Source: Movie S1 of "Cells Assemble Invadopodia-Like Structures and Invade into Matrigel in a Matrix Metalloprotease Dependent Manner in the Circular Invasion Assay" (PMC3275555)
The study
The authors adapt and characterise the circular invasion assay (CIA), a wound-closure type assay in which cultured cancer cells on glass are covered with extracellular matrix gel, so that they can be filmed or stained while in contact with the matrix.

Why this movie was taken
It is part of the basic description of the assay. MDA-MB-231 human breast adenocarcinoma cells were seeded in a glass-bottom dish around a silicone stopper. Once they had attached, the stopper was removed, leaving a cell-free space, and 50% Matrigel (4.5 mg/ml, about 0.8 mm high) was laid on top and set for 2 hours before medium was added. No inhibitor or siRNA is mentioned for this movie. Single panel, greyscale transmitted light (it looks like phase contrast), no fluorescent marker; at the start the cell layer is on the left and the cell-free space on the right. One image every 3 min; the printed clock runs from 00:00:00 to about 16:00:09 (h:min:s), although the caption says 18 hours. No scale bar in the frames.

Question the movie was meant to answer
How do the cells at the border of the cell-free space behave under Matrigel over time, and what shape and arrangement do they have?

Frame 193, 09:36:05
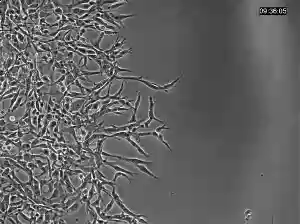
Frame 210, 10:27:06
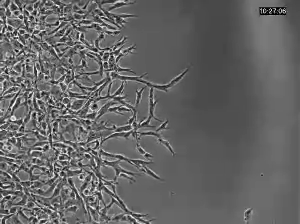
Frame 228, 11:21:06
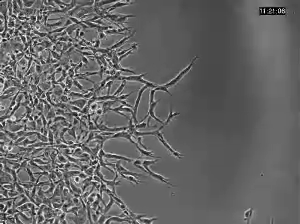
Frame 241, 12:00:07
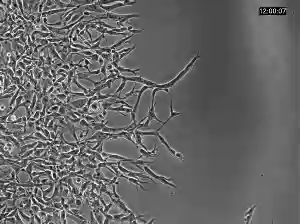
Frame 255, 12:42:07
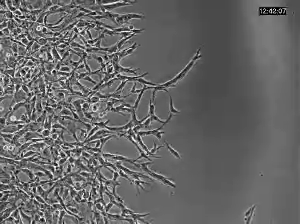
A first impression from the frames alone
The upper file keeps a sharp bend at a fixed point for over six hours while its tip moves on. Seen: at about 09:36 the lead cell takes a new oblique heading. The bend then stays at almost the same place to 16:00 while the tip advances several times farther. Specks in the free space hardly shift, so the field is stable enough to say this. A freely sliding tense strand would cut the corner. Inference: the strand is pinned there by adhesion, or cells follow a track or tunnel the leader opened in the gel. Later cross-strands attach near the bend and could hold it, but the bend was already fixed before they joined.

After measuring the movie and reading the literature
Cancer cell file keeps its leader's turn
In one file of cancer cells under a gel, the turn made by the lead cell stayed within about two pixels for over five hours while cell features streamed through it, which fits cells moving along a track the leader opened.

The tests that would settle the cause cannot be run here: there is no matrix label, nuclear marker, adhesion release or inhibitor for this bend. What follows rests on one bend in one file of one movie, plus one finger in a second movie.

A file of breast cancer cells pushes out under Matrigel, turns by about 57 degrees and goes on. The turn stays put. Its traced position moves by about 2 pixels between frames 193 and 301, while the file beyond it lengthens from 18 to 78 pixels by the end. A fixed speck moves less than half a pixel from frame 165. The first reading needs three corrections: the turn is made earlier, at about frames 165-170, by a forked lead tip; it is rounded; and it stands without cross-strands for nearly two hours, not six, with a spur from the losing pseudopod beside it throughout.

What holds it? Forward-moving features outweigh backward ones at the bend at all eight speeds tested, and at all five after static pattern is removed; the ratio exceeds all 100 time-shuffled controls. So one parked cell is unlikely. The four clearest streaks may be fewer cells, and follower speed is uncertain, about 16 to 32 pixels per hour against about 9 for the tip. Tips located without anchors lie a median 0.67 pixels from the later path, compared with 14.6 from the straight chord, although a tenth are more than 4 pixels off. This fits followers using the leader's track.

Not everything fits. A lower bent strand in the same movie lost its connection at about frames 257-269. Its outer segment was later refilled near the same line, but through a new bend (by eye). So of two bent strands examined, one kept its bend. In Movie S2 a finger emptied in three episodes, leaving thin parallel lines in the gel, and refilled within 2-4 pixels. That shows re-use of a line, but the line is nearly straight. Movie S7 offers no comparable file.

Adhesion is untested and may contribute: Figure 2 shows adhesions at the glass and on the cell body in this assay. Bracing by the spur is also not excluded.

The source paper already says that chains form as following cells fill micro-tunnels, citing this movie, and Figure 1A prints the bent file. The nearest other paper opened, a model of neural crest chains, treats paths opened by preceding cells. What remains new is a measurement of one bend. Whether the abandoned spur seeds a later strand was seen once and is untested.

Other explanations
1. Adhesive pinning alone (about 12%; may well contribute). For: Fig 2 shows paxillin puncta near the glass and on the cell body in this assay. Against: the whole path stays put while features move through it. Not tested here. 
2. Bracing by the spur or cross-strands (about 10%). For: the bend is at a fork and has three strands on its convex side later. Against: fixed from about frame 170 to 207 without cross-strands, though the spur was there throughout, so bracing by the spur is not excluded. 
3. One stationary cell makes the bend (<5%). Against: forward traffic, a check. No nuclei, so not closed. 
4. Drift, splicing or tracing artefact (<2%). Against; bend visible by eye.

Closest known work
PMC3275555 (opened; source paper): same cells, movie and explanation; what is left is the measured fixity of one bend and the forward traffic through it. 
PMC3367809 (opened, passages only): nearest other paper. It models a path opened by a preceding cell, notes that later neural crest cells tend to follow preceding trajectories and that chains on an existing trajectory arrive faster; differs in system, and no single bend is measured in the passages read. 
PMC8375131 and PMC10980809 (abstract openings only, not opened): tracks made by fibroblasts for breast cancer cells; microtracks in hydrogels.

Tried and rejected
Cross-correlation of kymograph segments gave inconsistent speeds, some zero or negative, so follower speed is uncertain: the slope test favours 1.6 px/frame (32 px/h) in a check but 0.8 px/frame (16 px/h) after detrending in a check. The earlier claim that followers are three times faster than the tip (about 9 px/h) is dropped; they appear about two to four times faster. Bend angle after frame 305 rejected (tracer switched strands). Ridge picks on the lower strand and free arm jump between structures and are not used as moving controls; the visible moving case is the advancing tip. Block shuffling with 3-frame blocks keeps some real motion, so its mean log ratio is 0.57 and not zero. First script failed on import.

